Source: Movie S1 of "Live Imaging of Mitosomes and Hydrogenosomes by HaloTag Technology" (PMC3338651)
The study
The authors put HaloTag, a protein tag that binds its ligand covalently, into Giardia intestinalis and Trichomonas vaginalis, fused to proteins of their mitochondria-related organelles (mitosomes in Giardia, hydrogenosomes in Trichomonas). They test it as an alternative to GFP, whose fluorophore needs molecular oxygen to form.

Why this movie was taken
It is the live-cell test in Giardia. Trophozoites (strain WB) carry a plasmid expressing IscU, a mitosomal marker protein, with HaloTag at its C-terminus. They were incubated for 30 min with the fluorescent TMR HaloTag ligand, washed, incubated for another 60 min, and allowed to attach to the bottom of an optical 96-well plate filled with medium. Single panel, fluorescence only: red is the TMR ligand. A separate movie shows the same field in Nomarski contrast. One image every 10 s, 60 frames, played at 2 frames per second. No clock or scale bar in the frames.

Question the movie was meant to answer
Where does the TMR signal appear in living Giardia cells, and does its position, shape or brightness change over time?

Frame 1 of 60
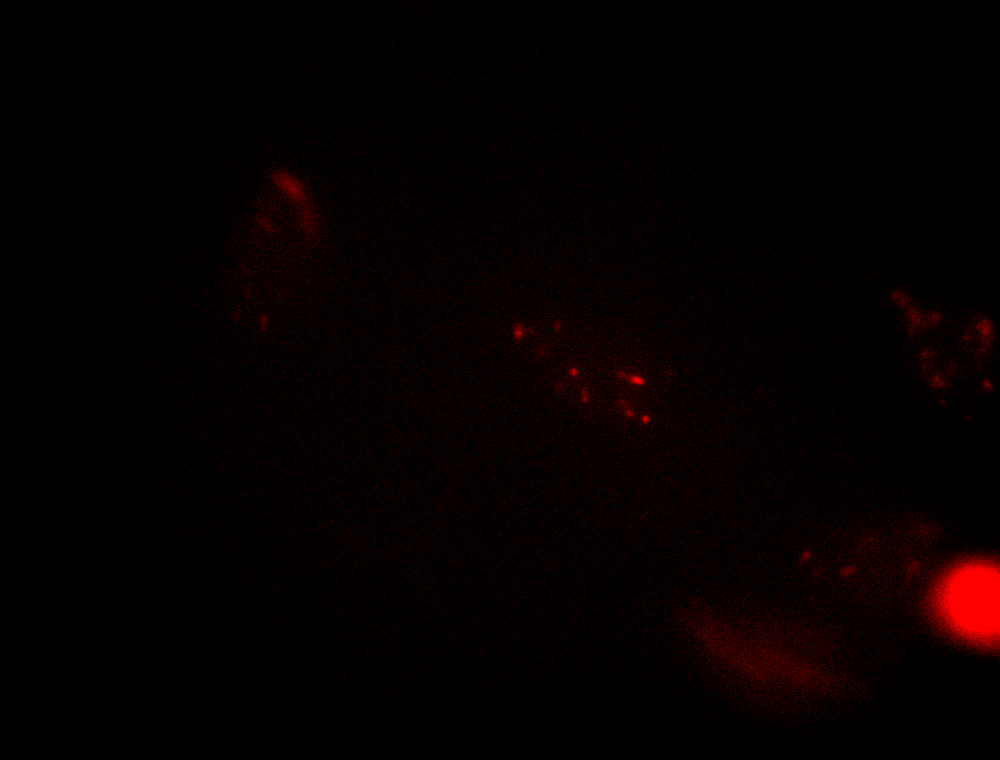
Giardia trophozoites are building iron-sulfur clusters in mitosomes, mitochondrial remnants that have lost their genome and respiration. IscU, imported into the mitosome matrix, is the scaffold on which the clusters form. Here it carries HaloTag, which binds the TMR ligand covalently and, unlike GFP, needs no oxygen to fluoresce. Because the ligand was washed out, the signal should mostly follow protein labelled earlier, so the movie tests whether that pool stays in the organelles and whether they move or change shape over about 10 minutes.

At the start, the cell near the middle of the field holds the label in roughly ten small, separate foci over very little cytosolic haze, as expected if IscU-Halo has been imported into mitosomes. The companion Nomarski view places the brightest, elongated focus between the two nuclei and the outermost one at the posterior tip. Other work describes a central mitosome group between the nuclei plus scattered peripheral ones [PMC5377515], so the elongated focus is probably that central group and most others are peripheral.

Labelling differs among neighbours: one has a curved band near one edge plus faint spots, another has irregular patches, and a third is diffuse, probably out of focus. Some trophozoites seen in Nomarski have no detectable label, probably because they express little or no IscU-Halo, so this movie does not show every neighbour. The saturated round body is probably a dead, dye-loaded cell or an aggregate, not mitosomes.

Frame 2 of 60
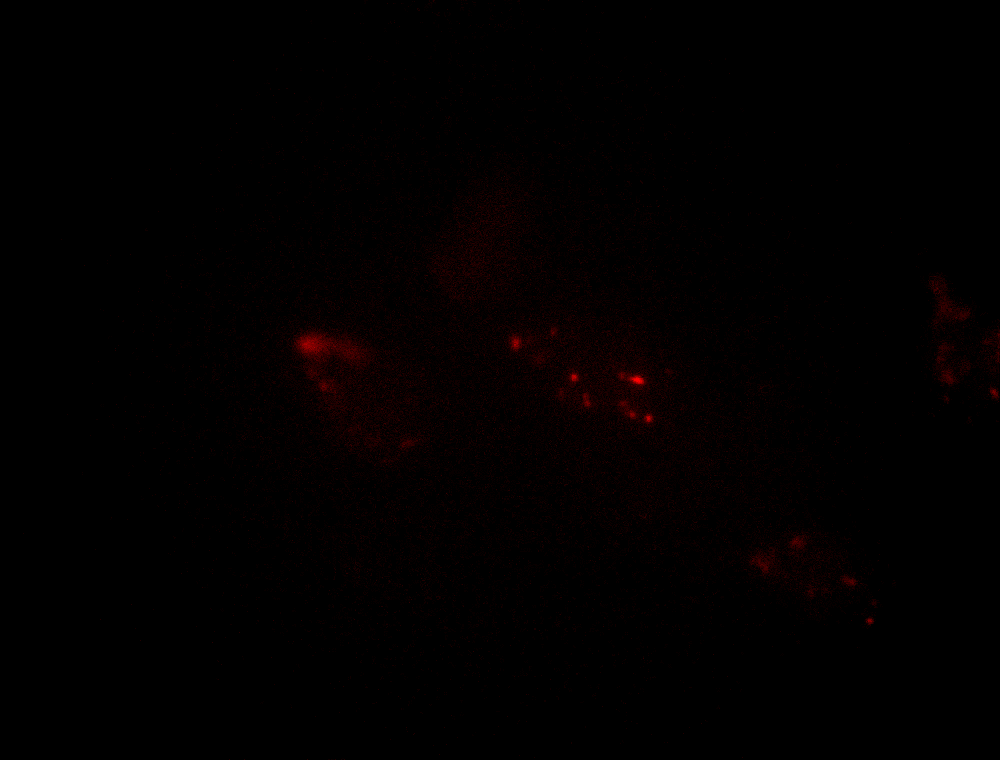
The trophozoites differ sharply in how firmly they are anchored, while the mitosomes in the steadiest cell stay in place. In the middle cell nearly every focus of labelled IscU can be matched after 10 s, including the elongated one and its paired neighbours. Foci at one end shift slightly together while those at the other barely move, so the cell probably pivoted or tilted a little; independent organelle travel would have scrambled the pattern. Attachment by the ventral disc would explain this stability, though the disc is not visible here.

The neighbour with the curved band appears to have moved and turned, keeping its band and faint spots, probably by flagellar swimming. The patchy cell at the field edge also shifted and turned. Near the departed bright body, the foci are rearranged, so I cannot tell whether the same cell turned or another arrived. The bright body's rapid disappearance suggests it was unattached, but does not show what it was.

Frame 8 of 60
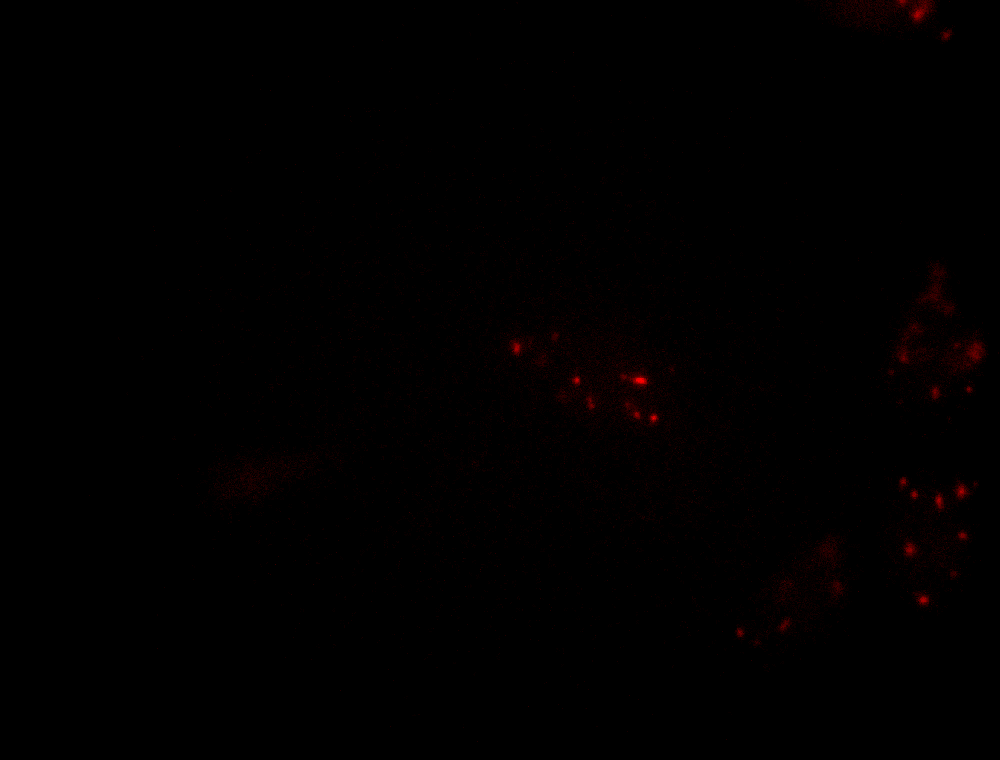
The attached middle trophozoite holds its mitosomes almost fixed for a full minute. Every main focus of labelled IscU persists, including the elongated one and the close pairs, with only tiny shifts, no visible splitting or merging and no clear dimming. Organelles this small, if free in cytosol, should diffuse noticeably in that time, so something probably tethers or confines them, perhaps the cytoskeleton.

Its neighbours keep swimming. The cell with the curved band passes beside the middle cell, then probably turns up on its far side before being lost; its band opens into a V on the way, so I now read that band as a blurred, tilted view rather than a fixed structure. A trophozoite newly in view at the field edge shows about ten scattered, sharp foci, and the patchy cell nearby resolves into more spots as it comes further into the field. Some of the apparent labelling differences therefore probably reflect focus and tilt, with punctate mitosomal labelling not unique to the middle cell.

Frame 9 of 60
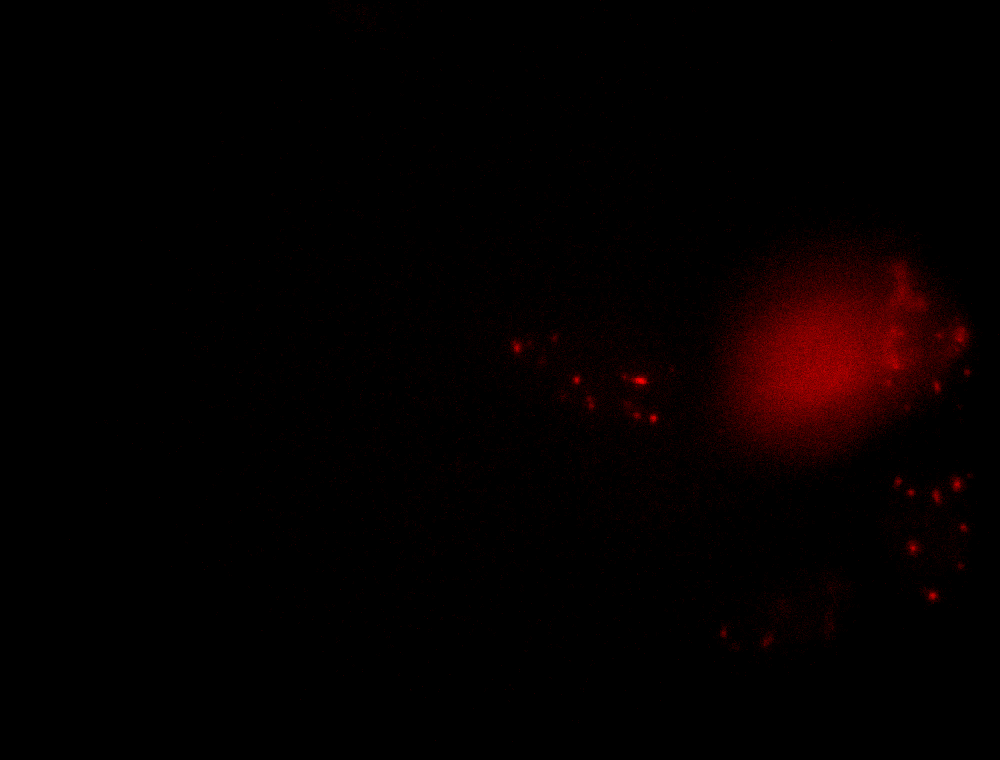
Two trophozoites at the field edge pivot, each carrying its mitosomes around as a nearly rigid set. In the cell with about ten sharp foci, the labelled IscU spots keep their relative spacing while the whole pattern turns slightly, so the cell rotated and the organelles did not travel separately. Positional stability is therefore not special to the middle cell, whose foci again hardly move. The patchy neighbour also swings, its blurred end moving farther than its sharper end, as if that end sits closer to the surface and acts as a pivot.

The broad glow that appears beside and over the patchy cell is probably a heavily labelled, unattached cell or aggregate drifting above the focal plane, perhaps the earlier bright body returning. It is unlikely to be IscU released from mitosomes: it is far brighter than the patchy cell was, while that cell's foci persist through it. Meanwhile the cell below shifts and partly defocuses, and the one at the upper edge leaves view.

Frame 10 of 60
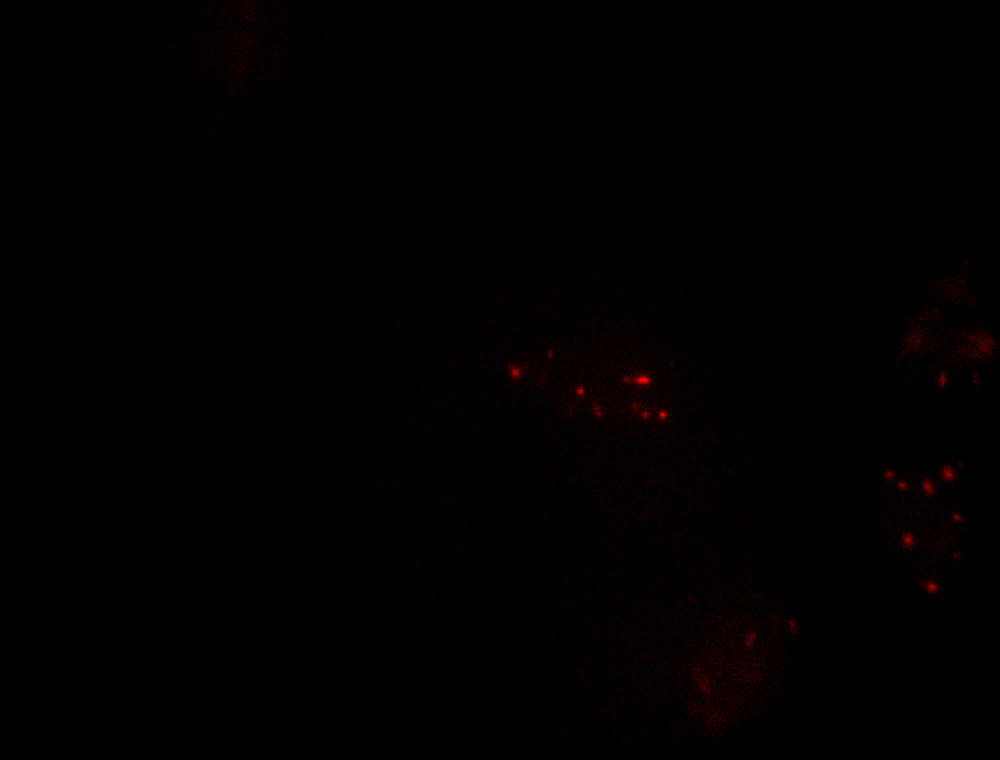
The middle trophozoite pivots by roughly 10 degrees and carries its mitosomes with it as a set. Foci of labelled IscU at its far end sweep sideways, those midway move less, and those around the elongated focus scarcely shift. Spacing is preserved, and the elongated focus turns with its faint partner. This strengthens the case that mitosomes are held in place relative to the cell body, probably by the cytoskeleton, rather than merely looking still because the cell was attached. The cell probably turned on its ventral disc, perhaps driven by flagellar beating.

The neighbour with sharp foci also slides and turns slightly, again with its pattern intact. The broad glow has gone within 10 s without leaving a haze, which favours a drifting unattached body over released IscU. The patchy cell keeps a sharp focus while the rest blurs, so it probably tilted. The cell below moves and changes pattern too much for me to match its foci.

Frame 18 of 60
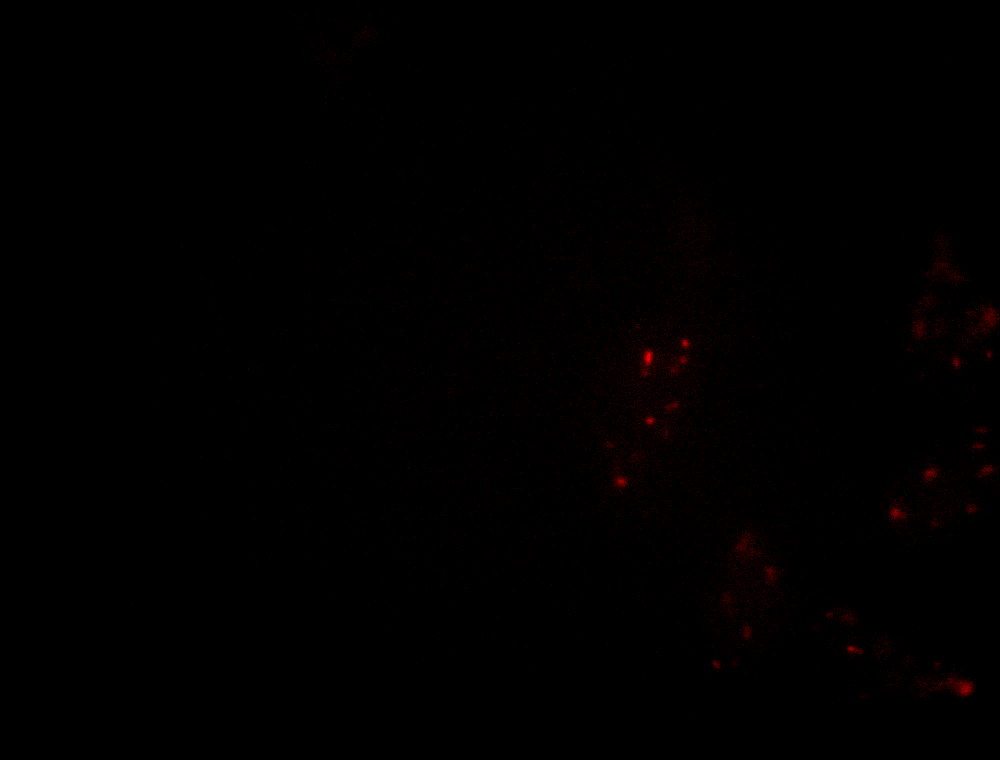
Two trophozoites make large turns in the plane of the surface, and their mitosomes go with them as fixed sets. The middle cell drifts in small steps, about 18° over the first 50 s, then swings about 65° within the next 20 s, most of it in the first 10 s, and settles. Its labelled IscU foci keep their spacing and handedness, the elongated focus turns with its partner, and none visibly splits or merges. The sharp-foci neighbour drifts only about 10° in more than a minute, then turns nearly 80° the opposite way within 10 s; nearly every focus fits that single rotation, and one probably left the field. This is the strongest evidence yet that mitosomes are anchored relative to the cell body, though the anchor is unseen.

Staying in focus without mirror reversal argues against flipping, but brief detachment is possible. Flagellar beating probably drives both turns; another trophozoite lay beside the neighbour just beforehand, so contact may have contributed. Below, two spotted cells now appear, at least one a newcomer, and I cannot assign their identities.

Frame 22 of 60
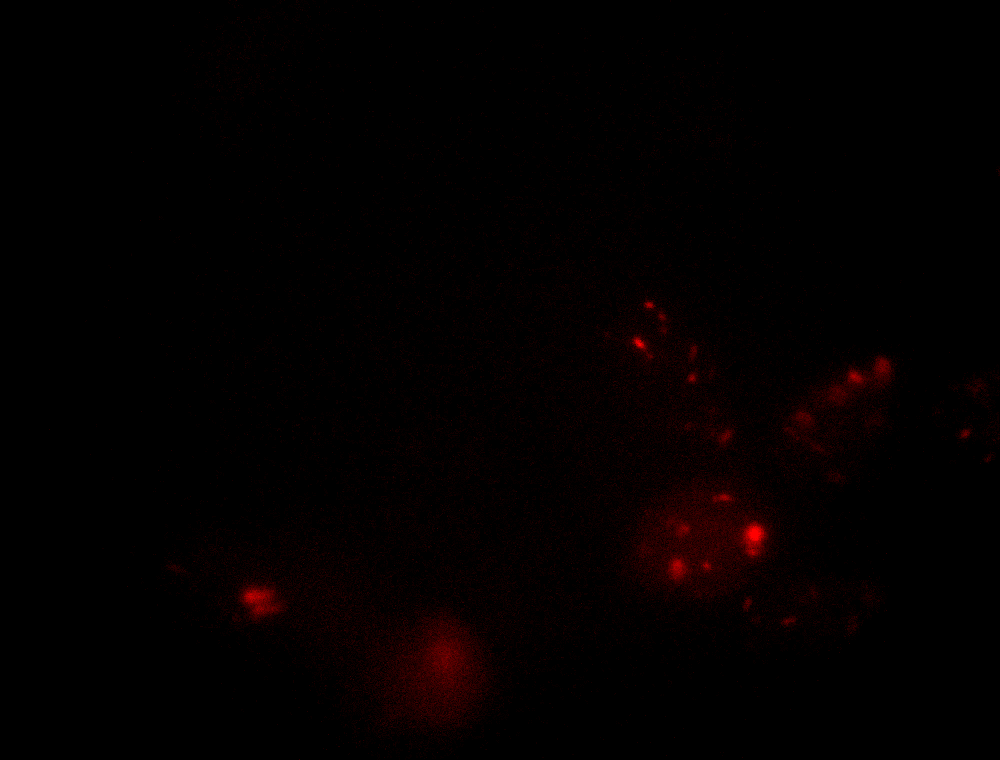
The middle trophozoite stays put for 30 s, then turns about 55° within 10 s, carrying its mitosomes as one fixed set. Labelled IscU foci keep their spacing across the cell, and the elongated focus and its partner turn by the same angle, so even organelle orientation seems locked to the cell body. The main foci neither split, merge nor clearly dim. A brightly labelled trophozoite appears beside it during the same 10 s, and the companion Nomarski movie catches a tilted swimmer overlapping the middle cell's tail just before the turn. A collision or a neighbour's flagellar currents may therefore have caused it, though the middle cell's own flagella could have done so.

The sharp-foci neighbour leaves within 10 s, showing that even a long-steady cell can release quickly. Other trophozoites pass through, one smearing into curved parallel streaks, as expected if its mitosomes move together during exposure.

The bright newcomer combines large foci with a rounded haze. Higher expression with some IscU not yet imported could explain this, but out-of-focus mitosomes could too.

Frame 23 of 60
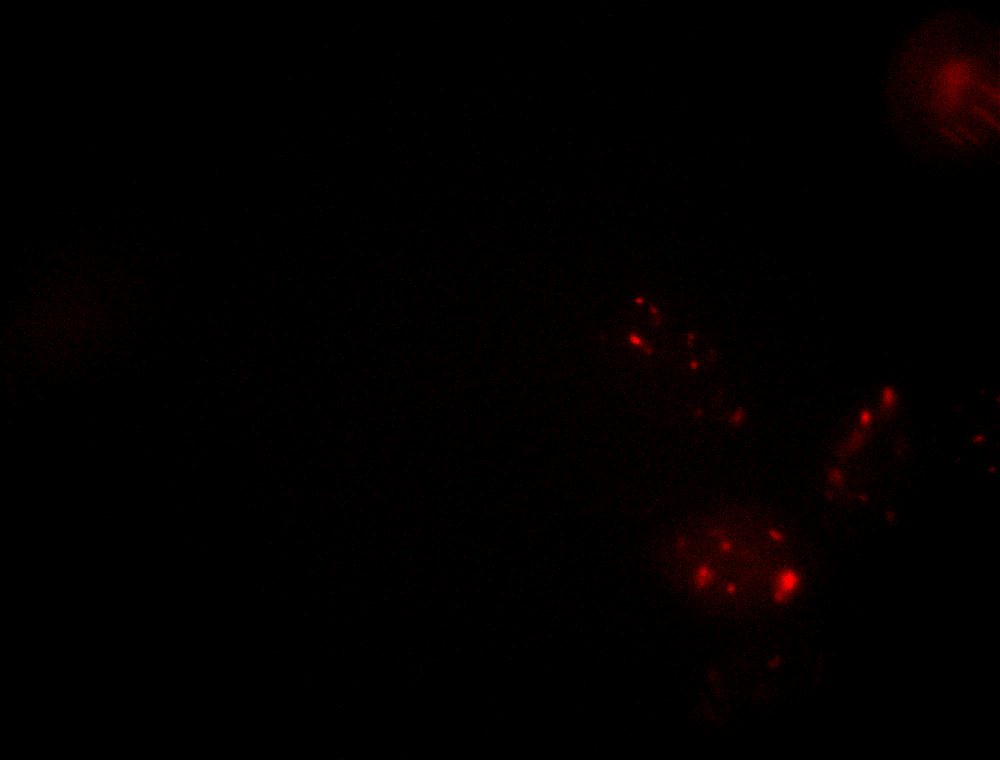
Three neighbouring trophozoites turn at once, by different amounts and in different directions, and each keeps its mitosomes as a fixed set. The middle cell pivots about 10° near its elongated focus, the elongated cell beside it turns about 25° the same way, and the bright newcomer turns about 25° the opposite way while sliding. Labelled IscU foci in all three keep nearly the same spacing, which extends the anchoring evidence to two more cells. The differing turns rule out stage drift or uniform flow as the sole cause; flagellar beating, perhaps with local currents between cells, is more likely.

In the bright newcomer, the haze travels with the foci and so belongs to this cell, though cytosolic IscU and out-of-focus mitosomes remain possible. Its largest focus keeps its smaller companion, suggesting a stable organelle cluster or aggregate.

Other cells stay mobile: the two bright bodies on the far side leave, and a hazy, streaked one arrives, perhaps a cell caught swimming.

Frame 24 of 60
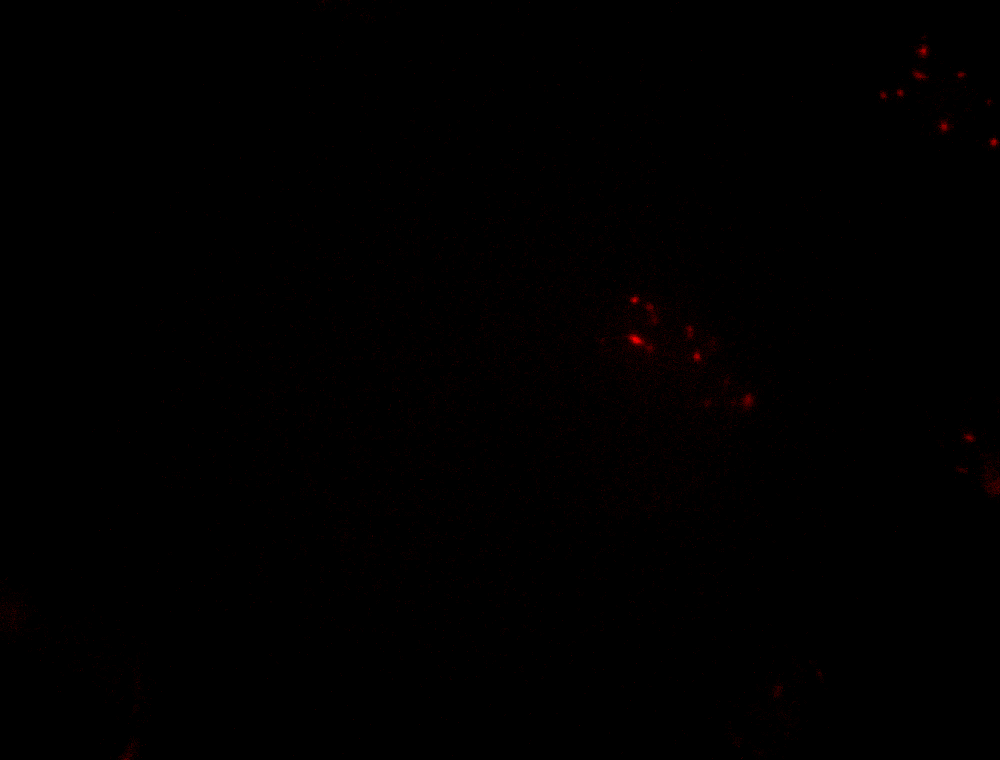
The middle trophozoite stays in place while its neighbours come and go, and its mitosomes again follow the cell body. It pivots another 8-9° near its elongated focus. The labelled IscU foci sweep farther the more distant they are from that point, with almost unchanged spacing and no clear dimming. The pivot may be where the cell grips the surface, but the disc is unseen.

The bright newcomer and the elongated cell beside it both leave within 10 s, probably by swimming. The newcomer's haze goes with it, so it leaves no sign of released label, though this does not separate cytosolic IscU from out-of-focus mitosomes.

Where the hazy, streaked body was, a trophozoite now shows about eight sharp foci. It may be the same cell, newly slowed or settled, with streaks resolving into mitosomes; replacement by another cell is equally possible. Its low haze again fits mitosomal IscU.

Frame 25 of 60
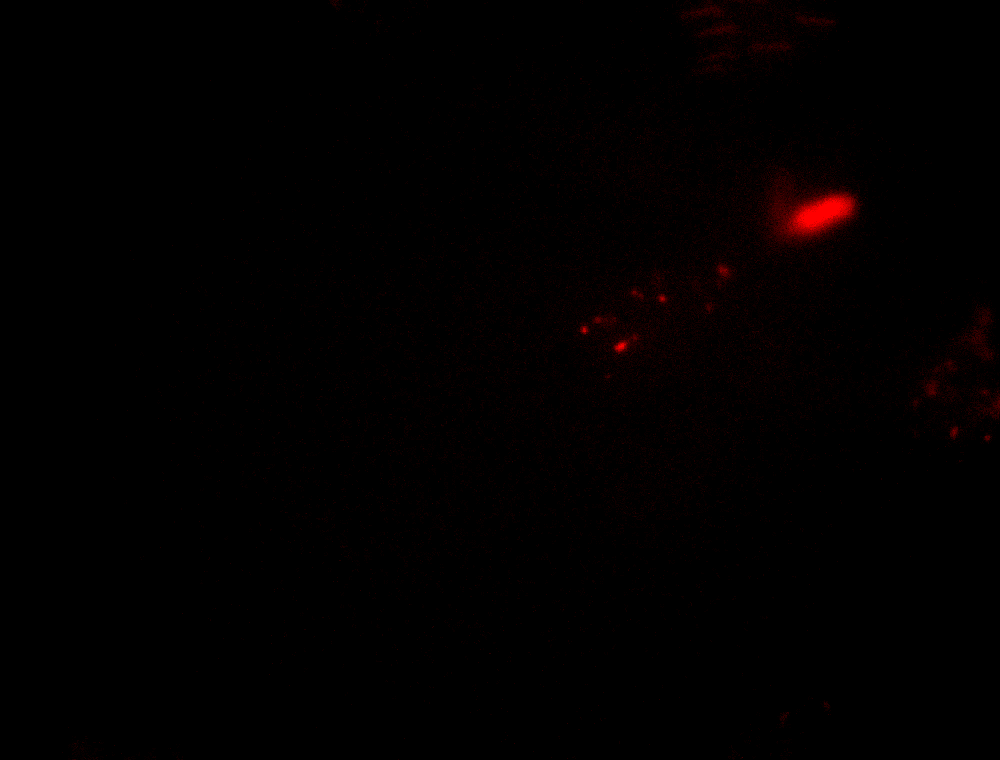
The middle trophozoite swings about 65° within 10 s and carries its mitosomes round as one rigid set. Labelled IscU foci near and far from the pivot fit the same rotation, and their distances from the elongated focus change by only a few percent. That focus and its partner turn by about the same angle. The pivot again lies near the elongated focus, which shifts only slightly. Sharp foci show the cell was nearly still during this exposure. As before, small pivots give way to a large turn, perhaps when ventral-disc grip loosens and flagellar beating takes over.

A saturated, elongated body arrives nearby, resembling the earlier bright one and probably a dye-loaded cell or aggregate. It may have disturbed the middle cell, but earlier turns occurred without it.

The trophozoite with eight sharp foci has left its place. Parallel streaks at the upper edge may be that cell swimming off, or another. Beside the far edge, a spotted, partly blurred cell now shows more foci, having either moved further into view or replaced its predecessor.

